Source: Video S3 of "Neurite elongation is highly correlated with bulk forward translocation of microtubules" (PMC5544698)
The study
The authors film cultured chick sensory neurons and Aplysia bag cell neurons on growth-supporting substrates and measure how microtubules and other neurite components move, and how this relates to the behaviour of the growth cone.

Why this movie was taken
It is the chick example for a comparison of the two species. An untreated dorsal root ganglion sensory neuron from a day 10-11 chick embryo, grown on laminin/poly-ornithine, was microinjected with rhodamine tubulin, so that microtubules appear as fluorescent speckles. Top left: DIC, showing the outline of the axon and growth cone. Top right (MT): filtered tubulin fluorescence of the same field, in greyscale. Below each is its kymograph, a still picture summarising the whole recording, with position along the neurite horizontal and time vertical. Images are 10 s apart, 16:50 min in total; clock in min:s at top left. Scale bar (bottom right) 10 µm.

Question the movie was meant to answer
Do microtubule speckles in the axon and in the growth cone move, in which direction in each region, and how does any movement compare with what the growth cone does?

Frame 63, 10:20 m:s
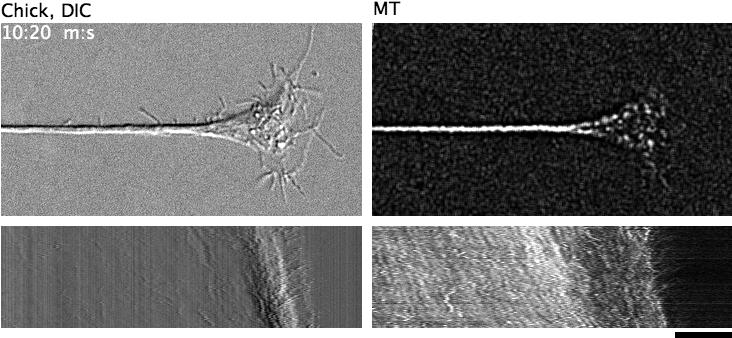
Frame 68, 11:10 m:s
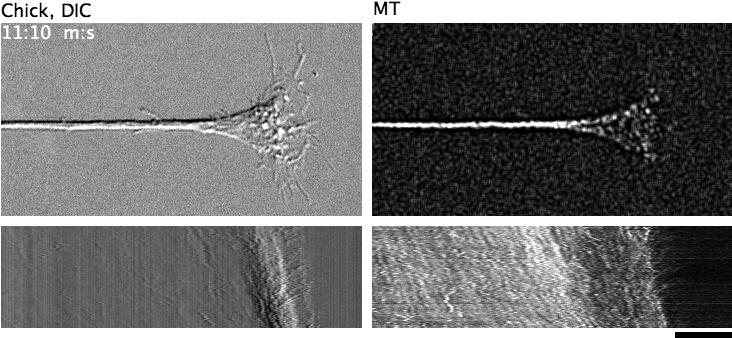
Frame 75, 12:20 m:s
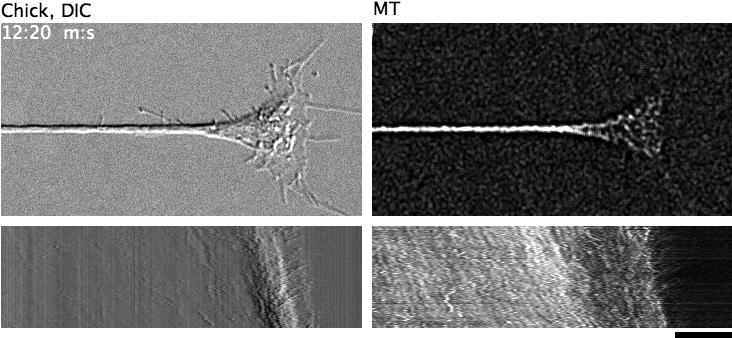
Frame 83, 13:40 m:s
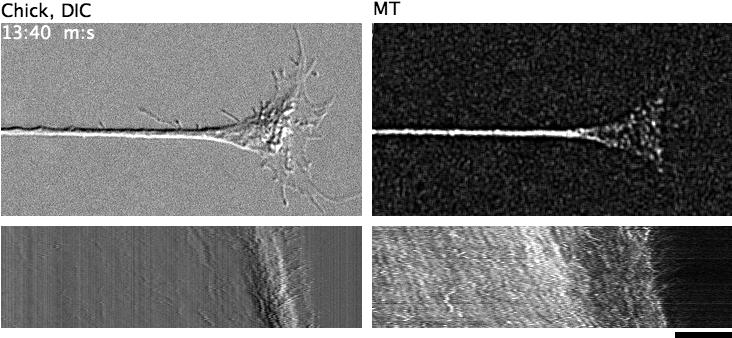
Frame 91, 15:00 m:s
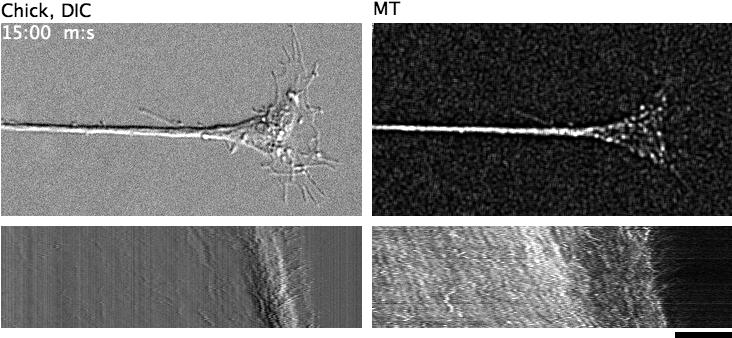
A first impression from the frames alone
The axon appears to slide forward past an anchored filopodial tip, drawing the filopodium out along the shaft. Seen: from about 10:20 the filopodium tip stays nearly fixed while its insertion on the axon appears several µm further distally by 16:40, so the filopodium becomes longer and more oblique, pointing back toward the cell body. Known: axonal tubulin streaks slant distally at roughly 0.5-1 µm/min here. Inference: the whole axon, including its cortex and membrane, may translate forward relative to a point attached to the laminin, which would be an internal fiducial for bulk translation. The base seems to lag the lattice (about 3-5 µm in 6.5 min, near the low end of the lattice speed), so cortex and microtubules may be partly coupled. Base sliding or remodelling could also do this.

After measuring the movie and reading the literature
Axon slides past some anchored side filopodia
In one growing nerve fibre, two thin side spikes stayed in place at their tips while their roots on the fibre crept forward, as one did in a second fibre, so the spikes were drawn out backward; the roots moved unevenly, and several short side spikes hardly moved at all.

What cannot be tested comes first: there is no bead, membrane, actin or adhesion marker in this movie, so surface motion and tip adhesion are inferred. The test that could be run, whether all insertions move with the microtubules, came out against.

A chick sensory axon grows while its microtubules creep forward as an array. If the shaft surface creeps too, anything fixed to the dish but rooted on the shaft should be drawn out behind. The backward-leaning filopodium above the distal axon behaves this way. It is followed from about frame 46. Its tip stays at 140.4 ± 0.6 px, against a substrate dot that shows no drift. Its root moves from about 149 to 189 px, its length grows from 2.2 to 9.3 µm and its angle falls from 46° to 22°. Over frames 63-101 the root averages 0.79 µm/min and local tubulin 0.8-0.9, by a method that recovers an imposed shear and fails on scrambled frames.

A second filopodium, on the opposite side, also has a fixed tip and an advancing root in frames 36-60. That makes 2 of 2 long filopodia measured in this neuron; a third could not be measured. Sway of the axon explains almost none of the upper root's motion. In Video S2, one filopodium is likewise drawn oblique from a fixed tip and then lets go. S1 was inconclusive, and S4 and S5 were not tested.

Several measurements go against simple carriage. The upper root slowed to 0.28 µm/min in frames 75-95 while microtubules ran at 0.8, then caught up at 1.6; the lower root stood still in frames 14-36. Short stubs near x 100, 177 and 198 in S3 and near x 240 in S2 lagged. The S2 root moved at about 0.8 µm/min beside internal material moving at roughly 2. Stubs may be held by their own tips, and zippering of a filopodium along the shaft, suggested in the last frames, could produce pauses and jumps. I therefore hold forward carriage with slip at 0.55 and contact-point change at 0.35.

The source paper's main result is bulk translocation, and it cites bead and branch-point motion. The filopodium is visible but unlabelled in Fig 3B. The nearest paper opened, PMC3823856, already states that beads on the axonal cortex and branch points advance with docked mitochondria. What remains is a label-free illustration in two neurons and an intermittent mismatch, seen in few structures, that needs surface beads and an actin marker.

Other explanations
(1) Contact-point change: zippering/unzippering or lateral sliding of the filopodium on the shaft, or local remodelling of its root. For: stalls and catch-up; proximal part lies flat on the shaft in frames 96-102; loop and cross-link in 75-79; lagging stubs. Against: lateral sway explains almost nothing (coefficient 0.1); a taut tether sliding freely would be expected to shorten (inference). 0.35 as main cause; probably contributes to the jumps. (2) Rigid filopodium rotating as the axon sways: not sufficient, as length changes from 2.2 to 9.3 µm. Under 0.03. (3) Stage drift: excluded by the dot. Under 0.01. (4) Replacement by a new filopodium: no gap in sampled frames, unchanged tip. About 0.05. (5) Membrane rather than cortex moves: a variant of the main reading, not testable here.

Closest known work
Nearest opened: PMC3823856 (opened by passages). It states, citing earlier work, that beads bound to the axonal actin cortex, axonal branch points and docked mitochondria all translocate forward: the same conclusion for the shaft surface, by better markers. PMC11524947 (opened by passages): beads on the outside of axons, docked mitochondria, MTs and phase-dense objects share velocity profiles. PMC5544698 (source, opened by passages): same neuron, bulk MT translocation. PMC8899016 (axonal filopodia and branching in DRG neurons): abstract opening only, not opened. PMC2267140 (O'Toole 2008): tried, unavailable. Lamoureux 2010 not read. Left as new: only the use of substrate-anchored side filopodia as label-free markers (2 in S3, 1 in S2), and the observation that their roots stall relative to microtubules.

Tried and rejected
Stage drift and repeated frames: none found. Axon sway as the source of base motion: no. First unconstrained ridge fit wandered onto the growth cone; replaced by a constrained fit, still unreliable before frame 54. Block cross-correlation of MTs at long lags decorrelated; replaced by a short-lag fit with shear and scramble controls. Automated base fit of the third filopodium failed. S1 off-axis kymographs ambiguous. 'The whole surface and the lattice move as one': rejected as a general statement because of the stalls and stubs. 'The base lags the lattice' as an average for the reported filopodium: not borne out over frames 63-101.

